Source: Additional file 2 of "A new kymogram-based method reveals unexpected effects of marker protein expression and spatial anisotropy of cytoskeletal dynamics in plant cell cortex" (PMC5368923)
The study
The authors present QuACK, an ImageJ-based way to measure from kymograms how long cytoskeletal structures last and how far they shift sideways in living plant cells. As one test case, they compare Arabidopsis thaliana lines in which the actin-binding peptide Lifeact is fused to different fluorescent proteins.

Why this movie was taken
It is the representative recording for the GFP version of the marker; a companion movie shows the YFP version. It shows cotyledon pavement cells of a seedling (wild-type Col-0 background; 5 days old by the general methods) expressing Lifeact-GFP from the UBQ10 promoter. The greyscale signal is Lifeact-GFP, which labels actin filaments and bundles. Single panel, spinning disc confocal, 100x oil lens, one frame per second; the printed clock runs from 00:00 to 01:43 (min:s). Scale bar 10 µm.

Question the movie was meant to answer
How do the labelled actin filaments and bundles behave over this time, in how long they persist and whether they change position, when GFP is the tag?

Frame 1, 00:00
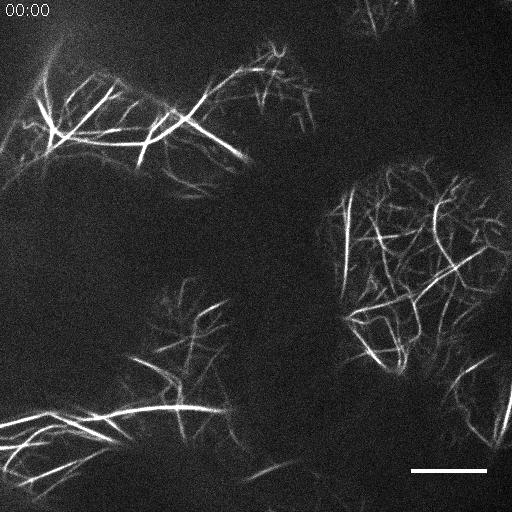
Beneath the plasma membrane of these cotyledon pavement cells, actin filaments form a thin cortical layer, squeezed against the wall by the large vacuole. In plant epidermis generally, single filaments grow by a micron or more per second and are soon severed by ADF/cofilin. Villins and fimbrins gather others into longer-lived bundles, which serve as tracks for myosin XI carrying organelles; myosin activity can also slide and bend the bundles. Lifeact-GFP binds these filaments reversibly, so brightness roughly reports how many lie together, though Lifeact can itself slow turnover when abundant. The recording asks how long the labelled structures persist and whether they shift sideways, with GFP as the tag.

At the start, the cells hold both populations. In the upper-left cell, thick bundles run for tens of microns and meet at branch points or crossings, with fainter filaments between them. The rounded cortical patch to the right carries a more open mesh of thin, curved, variously oriented strands crossed by a few bundles, so array organisation differs locally. The dark expanses are probably cortex curving out of the thin focal plane rather than actin-free cytoplasm. The filaments are clearly polymerised and networked, but one frame cannot show their turnover.

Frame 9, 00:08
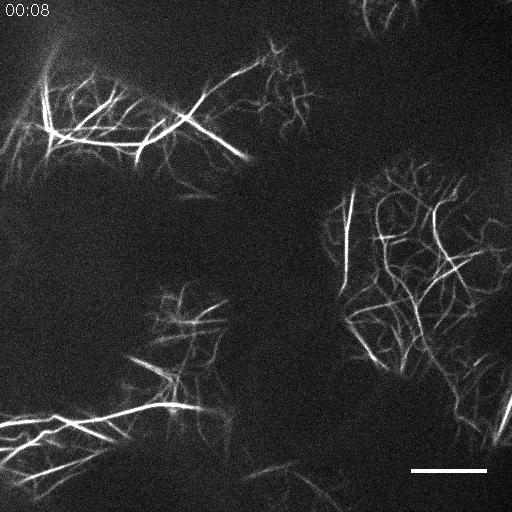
Within eight seconds the two populations separate by lifetime: the thick bundles largely persist while the fine filaments between them are remodelled. In the upper-left cell the crossing bundles hold their positions, but the thin network at the lobe tip takes a new pattern, and the bundle feeding it straightens where it had curved over. In the right-hand patch, fine strands rearrange into a loop, and by about four seconds a long strand runs unbroken from the patch into the small array below it. If it is a single strand, the patch and that array probably belong to one cell. Its rapid appearance over several microns could reflect growth, sliding of an existing filament or movement into focus.

Persistence does not mean rigidity. The lower-left bundles shift by roughly a micron or less, and one develops kinks, as expected if something pushes or pulls along it. Myosin-driven sliding or cytoplasmic drag are likely causes, while severing and regrowth probably contribute to the fine-filament turnover; neither mechanism is labelled here.

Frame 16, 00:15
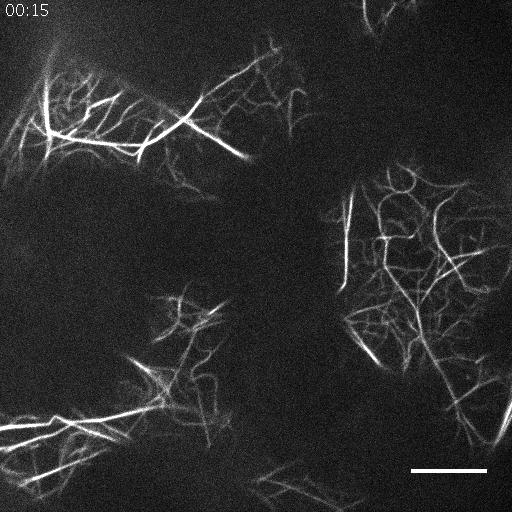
Bundles are now changing as well as fine filaments, so bundling looks reversible rather than permanent. In the lower-left cell, the free end of the main bundle loses about 5 µm of its bright length over roughly five seconds, while its kink further back stays in place. That argues against the whole bundle sliding backward; the end is more likely unbundling, being severed or partly leaving focus. The bundle joining it obliquely also frays into a fan of thinner strands near the junction, consistent with crosslinks loosening or filaments being pulled apart.

Straightening is also visible: the neighbouring bundle loses its bend and shifts by up to about 2 µm, more than I noted earlier, suggesting tension, probably from myosin. In the right-hand patch, the long strand also straightens, while thin strands form a small closed loop near the upper edge. The crossing bundles in the upper-left cell and the steep left-edge bundle in the right-hand patch barely move, so stability varies from bundle to bundle.

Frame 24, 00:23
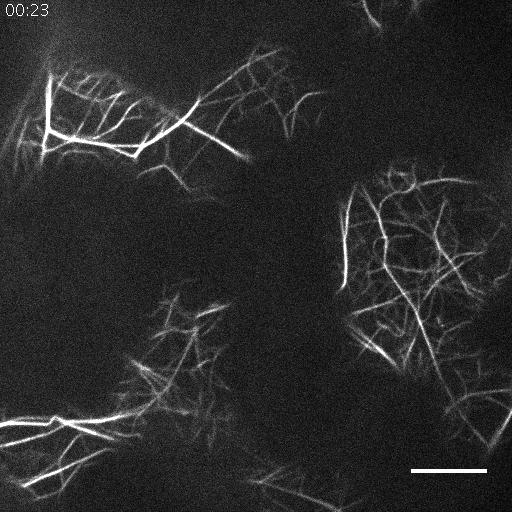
Bundle splitting now appears in the right-hand patch as well. There, the short thick bundle at the lower-left edge shifts, its lower end advancing about 2 µm over roughly five seconds, and then opens into thinner strands. Movement followed by splaying suggests that filaments are being pulled past one another, probably by myosin, while crosslinks release. Severing could contribute, but the strands remain visible, so this is not simple disassembly. Nearby, a slack strand that was joined to the long strand by a bent tip loses its bend from about 00:18 and points straight at the long strand, which itself stays nearly in place. This looks like slack being taken up within an existing connection, though growth is possible.

In the lower-left cell, the receding bundle now curves smoothly into the oblique strand toward the lobe tip, so its earlier shortening was probably part of rerouting. Its kink has held for at least eight seconds, which suggests local anchoring. The upper-left thick bundles remain the stable framework, while fine filaments around them keep being replaced, including a newly prominent bent strand below.

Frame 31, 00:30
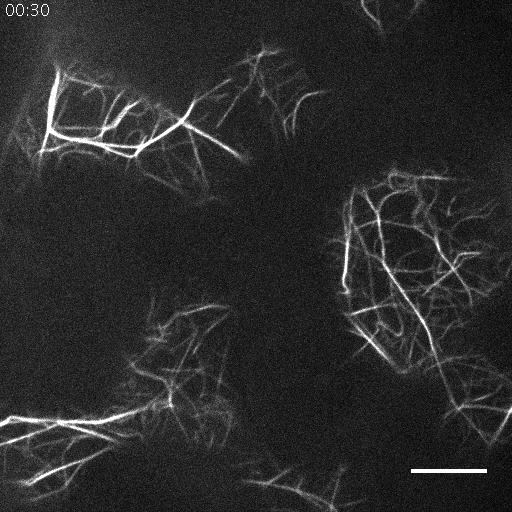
Tension within the network is being released and redistributed while the main junctions hold. Below the crossing bundles of the upper-left cell, the bent strand was drawn to a peak where a faint filament joined it to the bundle. Around 00:25 that peak relaxes into a smooth arc, which then fades, as expected if the filament was a tether that detached or was severed. Within about three seconds another thin strand extends down from the crossing; growth, peeling from the bundle or movement into focus could explain it.

Above, two side branches converge into a brighter strand, probably by zippering through crosslinkers. The steep left bundle's upper end swings about 1 µm around its fixed junction, so even this framework bends between anchors. The splayed bundle in the right-hand patch also becomes more compact, supporting reversible bundling.

In the lower-left cell, the kink I called anchored has gone from its former place, with a bend now about 6 µm further back; any anchoring was temporary.

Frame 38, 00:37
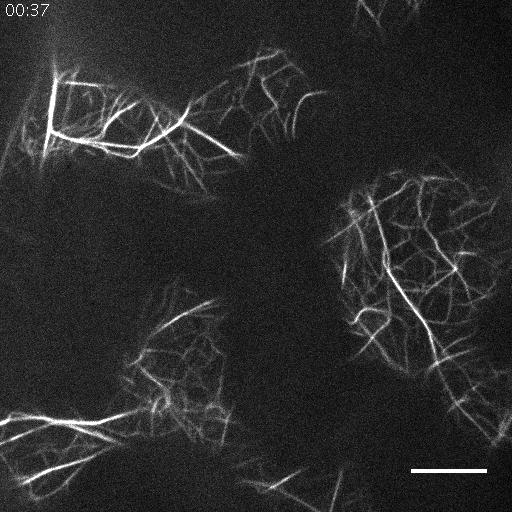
A bundle can stay in place and still be short-lived. In the right-hand patch, the lower tip of the steep left-edge bundle curls into a small hook around 00:30–00:32, and the bundle then loses its signal over roughly five seconds, until only about 3–4 µm remains bright. The remnant hardly shifts, so thinning by severing or unbundling is more likely than retraction, although part of it could have left focus. The curled tip suggests that the bundle was bent or compressed before it came apart. The splayed bundle below it also fades, while the long strand beside them brightens, so the loss is selective rather than a general dimming.

Other filaments take new paths. By 00:34, a straight strand about 14 µm long crosses the patch's upper end as the small loop there disappears. That is probably too fast for growth from one end, and suggests sliding or straightening of existing filaments. Farther down, a short bundle buckles into an arch around 00:35–00:37, so it is being pushed lengthwise or pulled sideways, possibly by myosin.

The upper-left framework still holds while a fan of thin strands becomes denser beneath its crossing.

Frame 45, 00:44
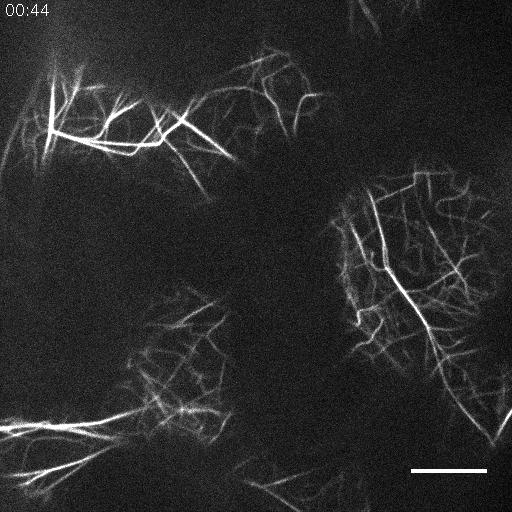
Filaments are being gathered into fewer, stronger connections at some sites while bundles come apart at others. Beneath the upper-left crossing, the dense fan gives way by about 00:43 to one brighter strand, and by 00:44 a smooth arc links the crossing to the lobe-tip mesh. In the lower-left cell, two neighbouring bundles draw together at their far ends. Zippering by crosslinkers, perhaps helped by myosin pulling, would explain these mergers.

The framework is less fixed than I said: its lower bend shifts about 2–3 µm toward the crossing, and the steep left bundle thins as a strand splays from it.

In the right-hand patch, the straight strand loses the segment beyond its crossing with the long strand by about 00:42, while the other half stays attached. That suggests severing at or near the junction, though detachment is possible. The long strand persists.

At the lower-left lobe tip, a hooked bundle straightens by 00:40, then thins as a differently oriented mesh replaces it, so straightening did not ensure survival.

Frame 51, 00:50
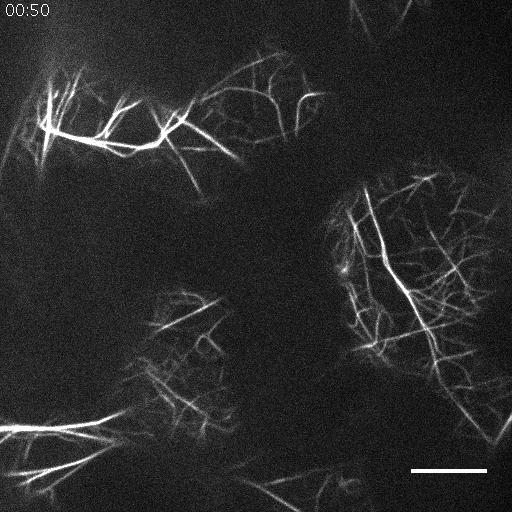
Zippering now reshapes the upper-left framework. The two bundles that ran side by side below the crossing merge over more of their length, and the sharp corner at their junction rounds into a smooth curve, most clearly after 00:48. The merged bundle is brighter, consistent with more filaments sharing crosslinks under tension. At the other end, the steep left bundle continues to splay, and nearby strands straighten into a roughly parallel set, so one framework bundles and unbundles at the same time.

In the right-hand patch, by about 00:49, a straight strand some 15 µm long crosses the lower end of the long strand. Part of its path already held a faint strand, so alignment or sliding of existing filaments is more likely than growth along its whole length. The long strand persists and stays split into two strands just below this crossing, so a partly opened bundle can hold for several seconds.

In the lower-left cell, the main bundle brightens along its shaft but its far end fades, losing its visible link to the lobe-tip mesh, which has reorganised around a new oblique strand.

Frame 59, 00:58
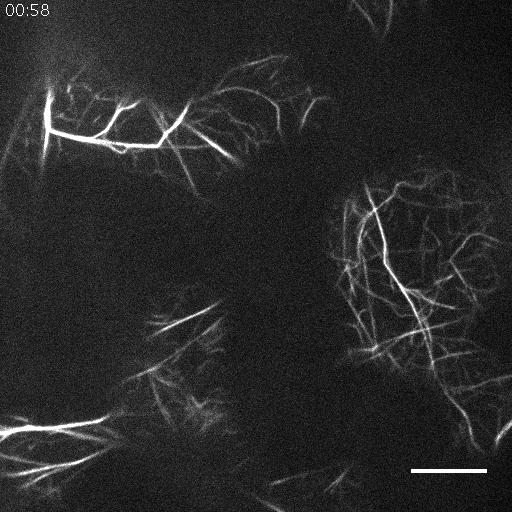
The upper-left framework is now consolidating and tightening. By 00:58 the steep left bundle has become a single bright, compact bundle, while the parallel strands beside it bend and break into short curved pieces between about 00:53 and 00:58. Some filaments probably zippered into the bundle and others were severed. The adjoining side branches also merge. Below, a slack filament loop shrinks from about 5 to 2–3 µm wide while the bundle beside it straightens, as expected if crosslinkers zip the slack in from both ends. The smooth curve I described at 00:50 was transient: it sharpens back into a corner.

In the right-hand patch, the long strand's lower end parts from its junction and turns wavy around 00:55–00:57. Slackening on release suggests it had been held under tension; its upper shaft stays put.

In the lower-left lobe-tip mesh, the recent oblique strand gives way to a differently oriented one about 15 µm long, probably aligned from existing pieces.

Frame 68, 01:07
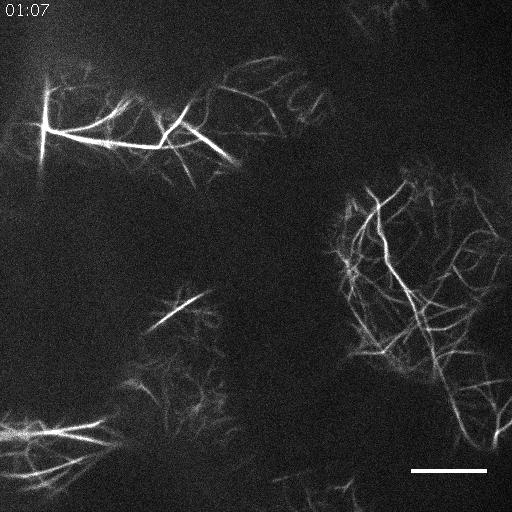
Crosslinked bundles are now partly unzipping. In the upper-left cell, the kinked side branch peels back along the main bundle, moving its branch point about 5 µm toward the steep left bundle. The peeling is most evident between 01:01 and 01:06, as the branch's sharp corner relaxes into a smooth arc. Tension along the branch, possibly from myosin, would explain both changes. The slack loop beneath the main bundle disappears after 01:04, through zippering, severing or release, while the main bundle and its sharp corner persist.

In the lower-left cell, the thick main bundle throws up a small arch at 01:02–01:04. Beside the arch it then frays into a diffuse brush, and its peak signal drops by about a third or more. Compression that buckles the bundle before its crosslinks release fits this order. In the lobe-tip mesh, the 15 µm strand kinks and turns wavy within about two seconds, then breaks into short pieces, as expected from lost tension followed by severing. The bundle just above it becomes more compact.

In the right-hand patch, the long strand's lower end straightens and appears to rejoin its junction, so its slackening was reversible. Its upper end bends, and the strand crossing it breaks into differently angled segments after 01:04.

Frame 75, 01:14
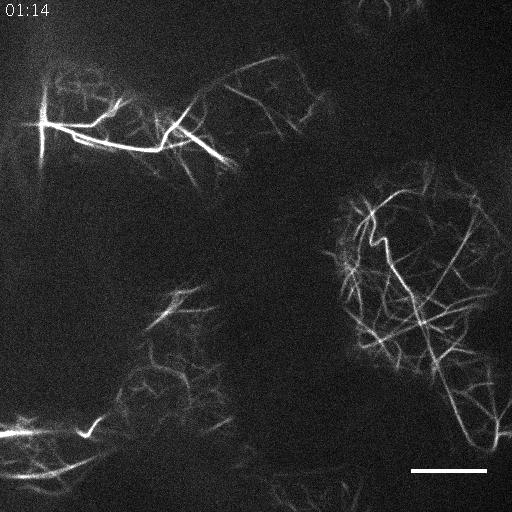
Buckling now dominates, as bundles are compressed along their length. In the right-hand patch, the upper junction of the long strand shifts about 1.5 µm, partly toward the lower shaft, which stays nearly in place. From about 01:08, the segment between them folds into a sharp zigzag without visibly breaking. The folded path becomes roughly 2 µm longer than before, more than the junction's approach can supply, so filaments are probably also being slid into the fold. Myosin-driven sliding against an anchored shaft could produce this; sideways drag could contribute. Meanwhile, straight strands about 15 and 18 µm long appear across the patch by 01:12, partly along existing pieces, so realignment is likelier than growth alone.

In the lower-left cell, the frayed end of the main bundle gathers again by about 01:12, but the stretch before its fork loses its signal between about 01:08 and 01:13, while the fork's lower arm fades. The fragment left beyond the gap, about 5 µm long, bends into a hook by 01:14. Unbundling or severing, followed by pulling on the freed end, fits this order. The compact lobe-tip bundle splays after 01:12.

The upper-left framework keeps its main junctions, although its side branch kinks again and a strand peels from the main bundle.

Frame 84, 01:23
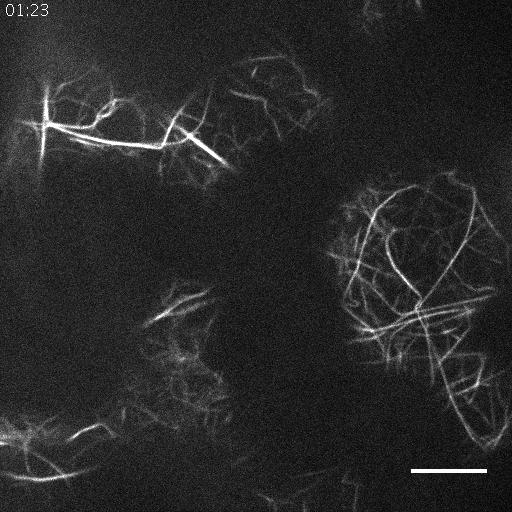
Stored bending is being released as bundles detach. In the right-hand patch, the long strand's zigzag persists until about 01:20. By 01:22 the shaft's upper end has left its junction and forms a smooth arc, while the bundle above now continues along a strand on the patch's left side. Severing or detachment at the folded segment would explain both, and my reading of compression fits this elastic recoil. Near the lower crossing the shaft is still connected but kinks where another strand meets it.

In the lower-left cell, the thick bundle at the left edge dims and spreads into a fine mesh, probably by unbundling, though part may have left focus. The freed fragment opens its hook, lengthens to about 7 µm and bends at its other end, so it is still being pulled or is joining other filaments. The splayed lobe-tip strands swing closer together, suggesting rebundling.

The upper-left framework holds while its side branch's end closes into a small loop, then narrows, probably by zippering; its link to the upper lobe fades.

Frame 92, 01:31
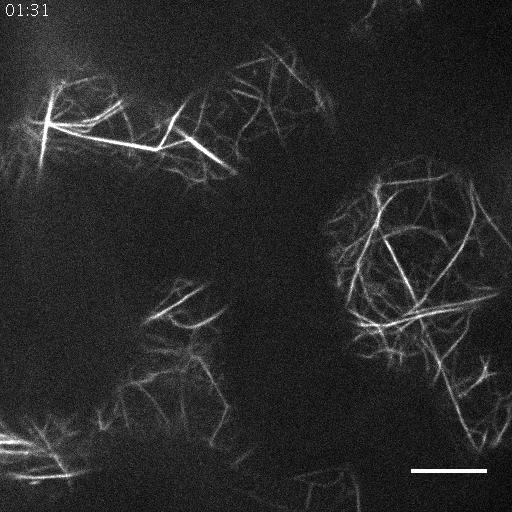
Slack strands are being pulled taut again, so release from a junction does not end a bundle's working life. In the right-hand patch, the long strand's freed shaft stays curved until about 01:28, then straightens over about 9.5 µm, with a sharp corner where a thin strand meets its upper end. That strand has probably recaptured and pulled it, perhaps through myosin.

At the lower-left lobe tip, the lower of the two bundles is drawn into a V by 01:26, where a bright strand tethers it to the mesh, then relaxes into an arc. The diffuse mesh below gathers into fewer strands radiating from one node, most clearly after 01:28, consistent with zippering and sliding. The freed fragment loses most of its length between 01:24 and 01:26, probably by severing or unbundling, while compact parallel bundles re-form at the left edge.

The upper-left main bundle holds, but the framework changes partners. The oblique bundle's original connection at the crossing thins and dims, and by 01:31 its upper end is tied mainly through a short straight link to the main bundle's corner, so a bundle can outlast its junction. The side-branch loop opens into nearly parallel strands, so the narrowing I read as zippering was at most temporary.

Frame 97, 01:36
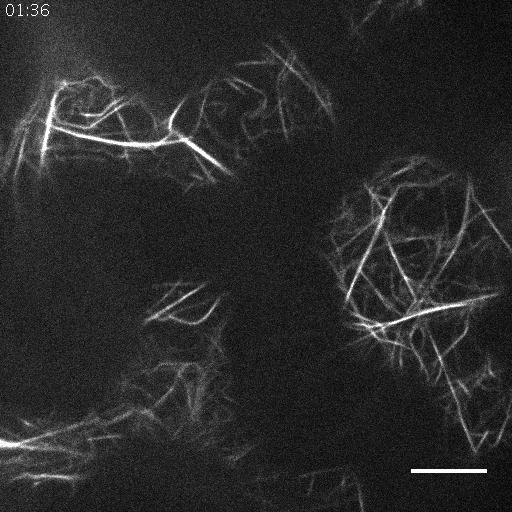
Scattered pieces are being joined into longer connections as bundles zipper together. In the lower-left cell, the left-edge bundles converge, and by 01:36 one nearly continuous strand, over 20 µm long, runs from them into the lobe-tip mesh. It forms over about three seconds as hooked and angled pieces along its path straighten and meet, so sliding and end-to-side capture, probably powered by myosin, are likelier than growth alone. Meanwhile the node I described at 01:31 breaks down: its long outer strand is gone after 01:34, leaving a diffuse mesh and a narrow loop.

In the upper-left framework, the persistent sharp corner rounds after 01:34. The foot of the bundle that rises from this corner toward the upper lobe slides about 2 µm along the short link, toward the oblique bundle. The link brightens as it does so, consistent with zippering, and the main bundle now runs almost straight into the oblique one.

In the right-hand patch, the paired strands at the lower crossing merge into one brighter bundle, while the long curved strand to their right splays at its lower end, so bundling and unbundling still coexist.

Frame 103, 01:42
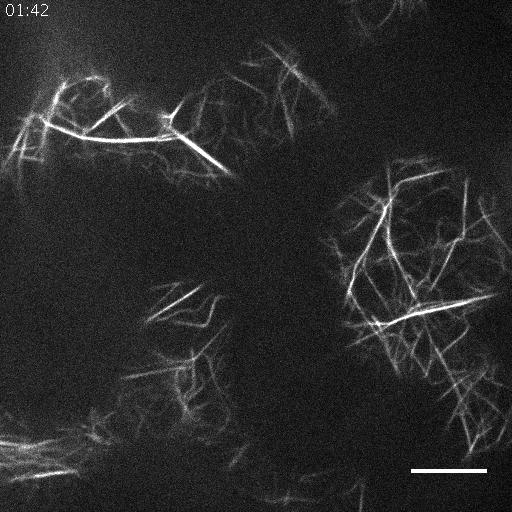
Zippering is reversible at the same site. In the upper-left cell, the side branch that peeled back along the main bundle at 01:07 now closes onto it again. The gap between them narrows from 01:37, and by 01:42 their branch point lies about 5 µm from the steep left bundle, with a slight bend in the main bundle there. Crosslinkers regaining contact, perhaps under pull from the branch, would explain this. The steep bundle meanwhile dims below its junction, probably by unbundling, so even this framework is losing an arm.

In the right-hand patch, the freed shaft of the long strand extends upward from about 01:37 and appears to rejoin the bundle it had left at 01:22, so its detachment was reversible too. The long curved strand beside it is drawn into a sharp kink by 01:42 where a thin strand meets it, suggesting a sideways tether under tension, probably from myosin.

In the lower-left cell, the 20 µm connection lasted only seconds: it fragments, the left-edge bundles splay, and a straight strand about 10 µm long forms in the lobe-tip mesh from about 01:37. The main upper-left bundle thus outlasts most of its connections.

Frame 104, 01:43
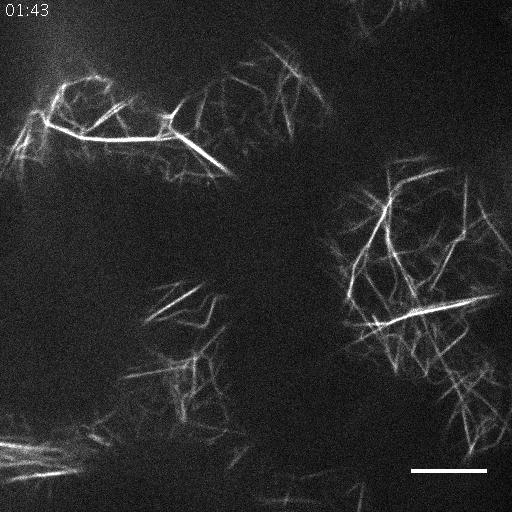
Over this final second, bundles hold their paths while the finer actin around them keeps changing, so the difference in lifetimes seen from the start persists to the end. In the upper-left cell, the main bundle and its bend stay in place, but the side branch separates into two nearly parallel strands along its outer half, probably as crosslinks loosen. A short strand also becomes distinct between the main bundle and the neighbouring junction, and thin filaments below the bundle take new shapes. Beyond the steep bundle's junction, the splayed strands shift and a cross-link between them fades. These changes are fast enough for sliding or severing, though small focus changes could contribute.

The right-hand patch keeps its main bundles and the sharp kink, so the probable tether still holds. Overall, persistence with GFP as the tag depends on local bundling and attachment: the best-connected bundles last longest, yet still bend, shift and exchange strands.

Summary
Cortical actin in these pavement cells is a network under constant remodelling. Filaments join or leave bundles, probably through crosslinkers, while growth and severing probably renew the fine mesh. Myosin probably pulls on them, though Lifeact-GFP shows only the actin. Fine filaments changed pattern within seconds from the start, while thick bundles lasted tens of seconds or more.

The upper-left framework persisted from 00:00 to 01:43, but it shifted by 2–3 µm, zippered (about 00:50–00:58), unzipped a branch (01:07) and closed it again (01:42). Its oblique bundle exchanged its junction at the crossing for a link to the main bundle (by 01:31). In the right-hand patch, the steep edge bundle curled at its tip and largely faded by 00:37. The long strand, continuous by about 00:04, slackened and rejoined (00:55–01:07), then folded into a zigzag (from 01:08). It left its upper junction by 01:22, straightened by 01:31 and appeared to rejoin from 01:37. In the lower-left cell, the thick main bundle arched and frayed (01:02–01:06) and broke by about 01:13; the left-edge array dispersed by 01:23, with bundles re-forming there by 01:31. Some losses may reflect actin leaving the thin focal plane.

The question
With GFP as the tag, labelled actin remains clearly dynamic. Of the brightest tenth of the traced network, about 72% still lies on traced actin (within about 0.3 µm) 10 s later and about 42% after 50 s. For the dimmest third the figures are 35% and 28%, where overlap by chance is about 17%. These are overlap figures rather than filament lifetimes, and faint strands are detected less reliably. Persistence does not mean immobility: bundles shift sideways by about 1–3 µm, bend and split. Comparing 00:00, 00:30, 00:58, 01:23 and 01:43 shows the lasting upper-left framework against a replaced mesh. Thickness did not guarantee survival, since the lower-left main bundle is lost between 00:58 and 01:23, so my suggestion that connection prolongs lifetime is only an impression. In the companion YFP recording, bright bundles stay in place longer (89% and 60% by the same measure). With one field each, cell-to-cell differences could explain this, so the movie answers only partly.

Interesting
1. The oblique upper-left bundle keeps its angle to within about 6° throughout and drifts about 2.5 µm, even though its upper junction is replaced. It may be anchored to the plasma membrane or ER; in plants the actin-binding protein NET3C sits at contacts between them (PMC6355705). Persistence is clear; anchoring is a guess. Imaging it with NET-family or ER contact-site markers, and in mutants lacking them, would test this.

2. The long strand folded (from 01:08), then formed an arc after leaving its junction (01:22), suggesting that actin stores and releases mechanical stress. Buckling or curling also came before the loss of two bundles: the right-hand edge bundle (00:30–00:37) and the lower-left main bundle (01:02–01:13). Bending may promote severing or unbundling, but two cases cannot show it. Laser cutting of kinked bundles, and imaging in myosin XI and ADF mutants, would separate elastic recoil, motor pulling and streaming drag, and test whether bends are cut.

3. The lower-left lobe-tip mesh repeatedly rebuilds, and its 20 µm connection (01:36) lasts only seconds. Lobe tips may favour turnover over bundling, perhaps through ROP signalling. Confidence is low from one lobe. Comparing lifetimes in lobes and necks through focal stacks, in wild type and ROP/RIC mutants, would test it.

